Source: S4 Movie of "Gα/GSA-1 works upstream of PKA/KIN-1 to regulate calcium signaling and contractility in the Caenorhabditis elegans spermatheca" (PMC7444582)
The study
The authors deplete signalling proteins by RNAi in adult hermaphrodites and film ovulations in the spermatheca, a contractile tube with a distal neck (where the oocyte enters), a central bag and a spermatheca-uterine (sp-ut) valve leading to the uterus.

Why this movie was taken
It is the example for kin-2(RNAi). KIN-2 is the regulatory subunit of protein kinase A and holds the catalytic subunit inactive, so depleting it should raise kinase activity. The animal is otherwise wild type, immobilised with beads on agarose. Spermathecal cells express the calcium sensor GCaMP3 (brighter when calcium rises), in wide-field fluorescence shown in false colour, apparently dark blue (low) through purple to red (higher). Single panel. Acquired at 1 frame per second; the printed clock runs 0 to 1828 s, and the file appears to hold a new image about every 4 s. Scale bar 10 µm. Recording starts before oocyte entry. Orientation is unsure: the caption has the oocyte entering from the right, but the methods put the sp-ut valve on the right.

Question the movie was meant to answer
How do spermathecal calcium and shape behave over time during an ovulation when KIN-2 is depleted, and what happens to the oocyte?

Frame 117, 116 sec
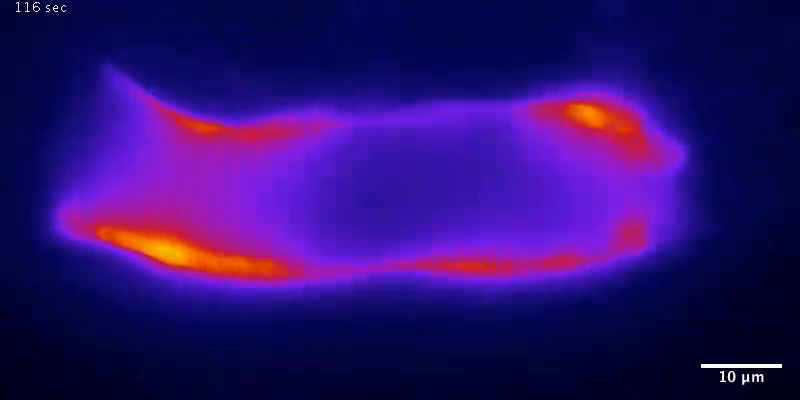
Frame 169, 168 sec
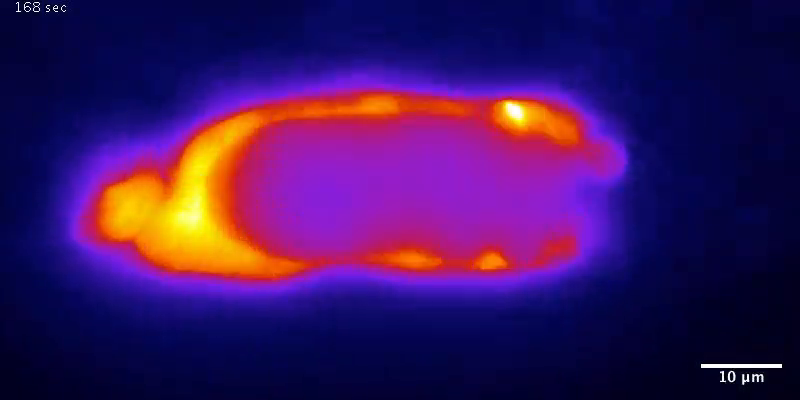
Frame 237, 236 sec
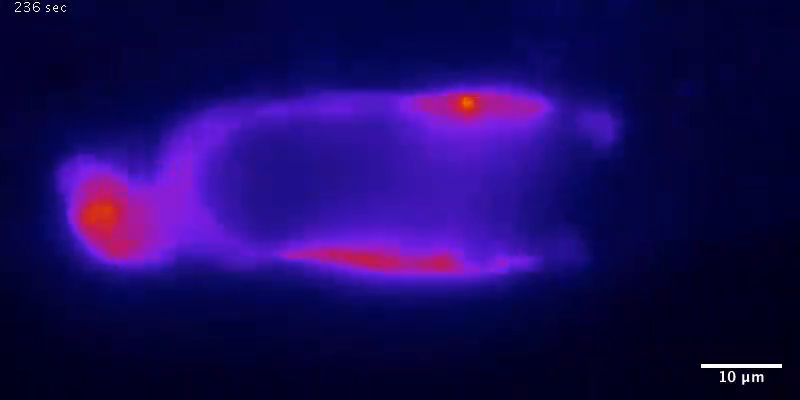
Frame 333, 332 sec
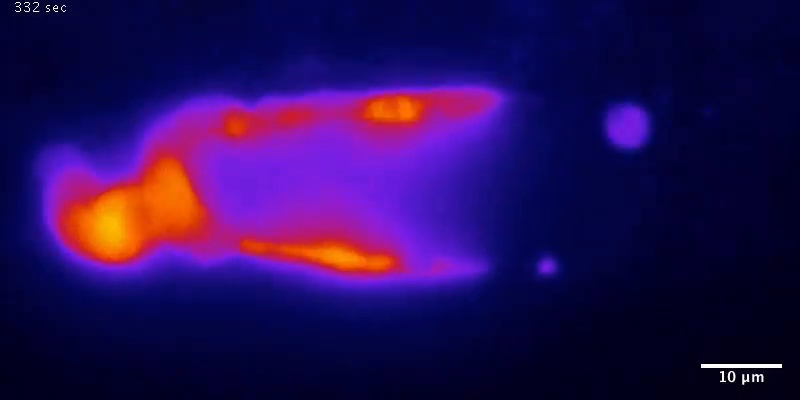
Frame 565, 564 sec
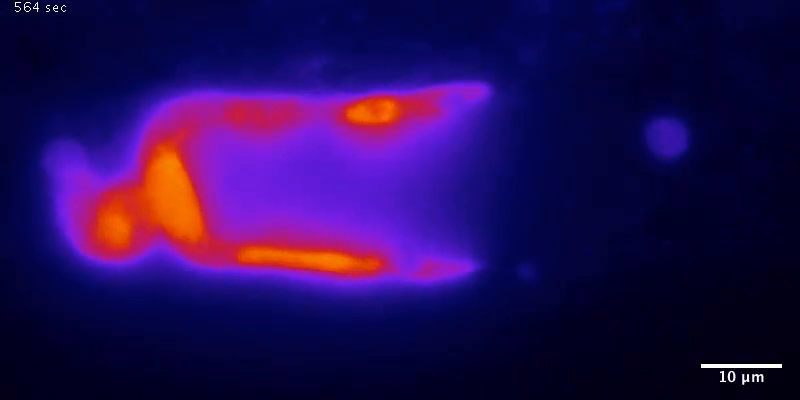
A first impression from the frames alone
The rear of the cavity flattens as the pulse train ends and the push stalls. Seen: at 312 s a smooth bright crescent cups a rounded rear boundary. By 332-364 s this has become a bright wedge with a straight, oblique inner face, which then persists for many minutes. The last pulse of the regular 28 s train is at 344 s, wall retreat largely ends soon after, and the separate body moves about 3 µm outward after 300 s. Inference: one mechanical event may link these, such as partial release of the embryo that unloads the rear wall, removes stretch and stops the oscillator. Alternatively, loss of calcium in part of the crescent simply leaves one bright neck cell outlined.

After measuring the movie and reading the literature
Rear wall flattening: partly cell lighting, cause untested
In one worm with an overactive kinase, the rear edge of the egg chamber first only looks straight because one cell glows between calcium pulses, then about 40 seconds later stays straight while the chamber is briefly narrower; where the embryo was, and what caused this, cannot be told from the movie.

What cannot be settled comes first: the movie has no marker for the embryo or the wall membrane, so neither cause nor embryo position can be tested, and everything below is one event in one animal.

With KIN-2 depleted, calcium pulses sweep from the neck towards the open valve end, yet the embryo is not expelled. The first reader saw the rear of the cavity turn from a cup at 312 s to a straight wedge by 332 s and proposed that partial release flattened the rear, unloaded the wall and silenced the pulses.

The shapes are there, but the early step is mostly lighting. The crescent is a pulse peak and the wedge the state between pulses; the same wedge appears near 272 and 300-304 s. At 228-344 s the face looks straighter when one cell beside the neck outshines its neighbours (r = -0.72; -0.45 with a second edge measure), and it is bowed again at 340-344 s. One trough, 240 s, stays bowed. S1 Fig shows wedge then crescent within three seconds.

A lasting change follows some 40 s later. From about 356-376 s the face stays flat, also in frames matched for brightness: 14-17 px of bowing before, about zero after. The rear bag narrows by 13%, starting at 300-344 s and recovering by about 450 s. This holds at three of three thresholds and in brightness-matched frames, without loss of edge sharpness. So the reader was right that the shape changes around then; calling it contraction is inference.

The proposed chain is not supported. Pulse height already falls at 284 s and weak pulses continue. Wall retreat slows before 344 s and ends near 400 s. The separate body moves out 3 µm and returns. Narrowing reverses, flatness does not, so one event does not explain both. An empty kin-2(RNAi) spermatheca pulses without an oocyte (Fig 3D). By eye, two of seven kin-2(RNAi) kymograms keep pulsing after the edge slows, while two of seven fade near the bend.

Flatness is not special to this condition: in the one testable other movie, wild type, the distal face flattens between about 100 and 150 s with the oocyte still enclosed, though without brightness matching.

The source paper plots the fade and stall (S4 Fig D panel 4 matches this movie) and says nothing found about the rear face. Fig 4, S2 and S8 Figs add nothing on it. What remains is a modest single-animal description: a flat distal face and a brief rear narrowing accompany the end of strong pulsing.

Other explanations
R1. Partial release unloads the rear, removes stretch and stops the oscillator: about 7% as a whole. For: rear narrowing begins at 300-344 s and retreat slows then, so a mechanical change near the reader's time is real. Against: pulse height falls from 284 s; pulses weaken rather than stop; width recovers by about 450 s without the strong train returning; the outside body returns to its start; an empty kin-2(RNAi) spermatheca pulses without an oocyte (1 shown, Fig 3D); in 2 of 7 kin-2(RNAi) kymograms (S4 Fig D panels 2 and 6, by eye) regular pulses go on for many cycles after the edge slows, while 2 of 7 (panels 3 and 4) fade near the bend.
R2. Flattening is wholly lighting, one cell outlined for good: about 20%. For: the early wedges. Against: ratio-matched sagitta 14-17 px before, -1.5 to 0.2 after; but few, correlated frames.
R3. Contents shifted forward at about 300-450 s and slipped back, without stopping the oscillator: about 8%. For: transient narrowing and brighter rear lumen. Against: the brighter lumen ends sharply at x about 325 px, as an overlying lit cell would; embryo not visible.
R4. Focus or bleaching: now tested for focus by edge sharpness, unchanged; unlikely.

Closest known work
Nearest: PMC7444582 (opened; source): plots the fade and the stall for this movie and shows empty-spermatheca pulsing; left over is only the face shape and the rear narrowing. PMC3650001 (opened, passages): wild-type transients begin in the distal constriction and spread proximally, filamin suggested as stretch sensor; same in distal cells leading; nothing on a flattened face in the passages read. PMC12645292 (opened, passages): repetitive pulses in gsa-1(gf) and goa-1(lf) with failed exit; no shape analysis in the passages read. PMC11518831, PMC7340503 (abstracts only, not opened).

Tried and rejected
Face contour at 25% of local contrast: unstable at 340-400 s and showing no clear flattening until after 400 s, not used. At 75% contrast the face was also flat or reversed in troughs at 208-216 s and 268-272 s, before the claimed event. Fixed intensity threshold for wall tips followed the pulse, replaced by a relative one. Darkest midline pixel as embryo marker: dominated by the open end. Outer neck edge: jumped between two levels. Literature searches on stretch, SPV-1 and PKA gave no report of this shape change.

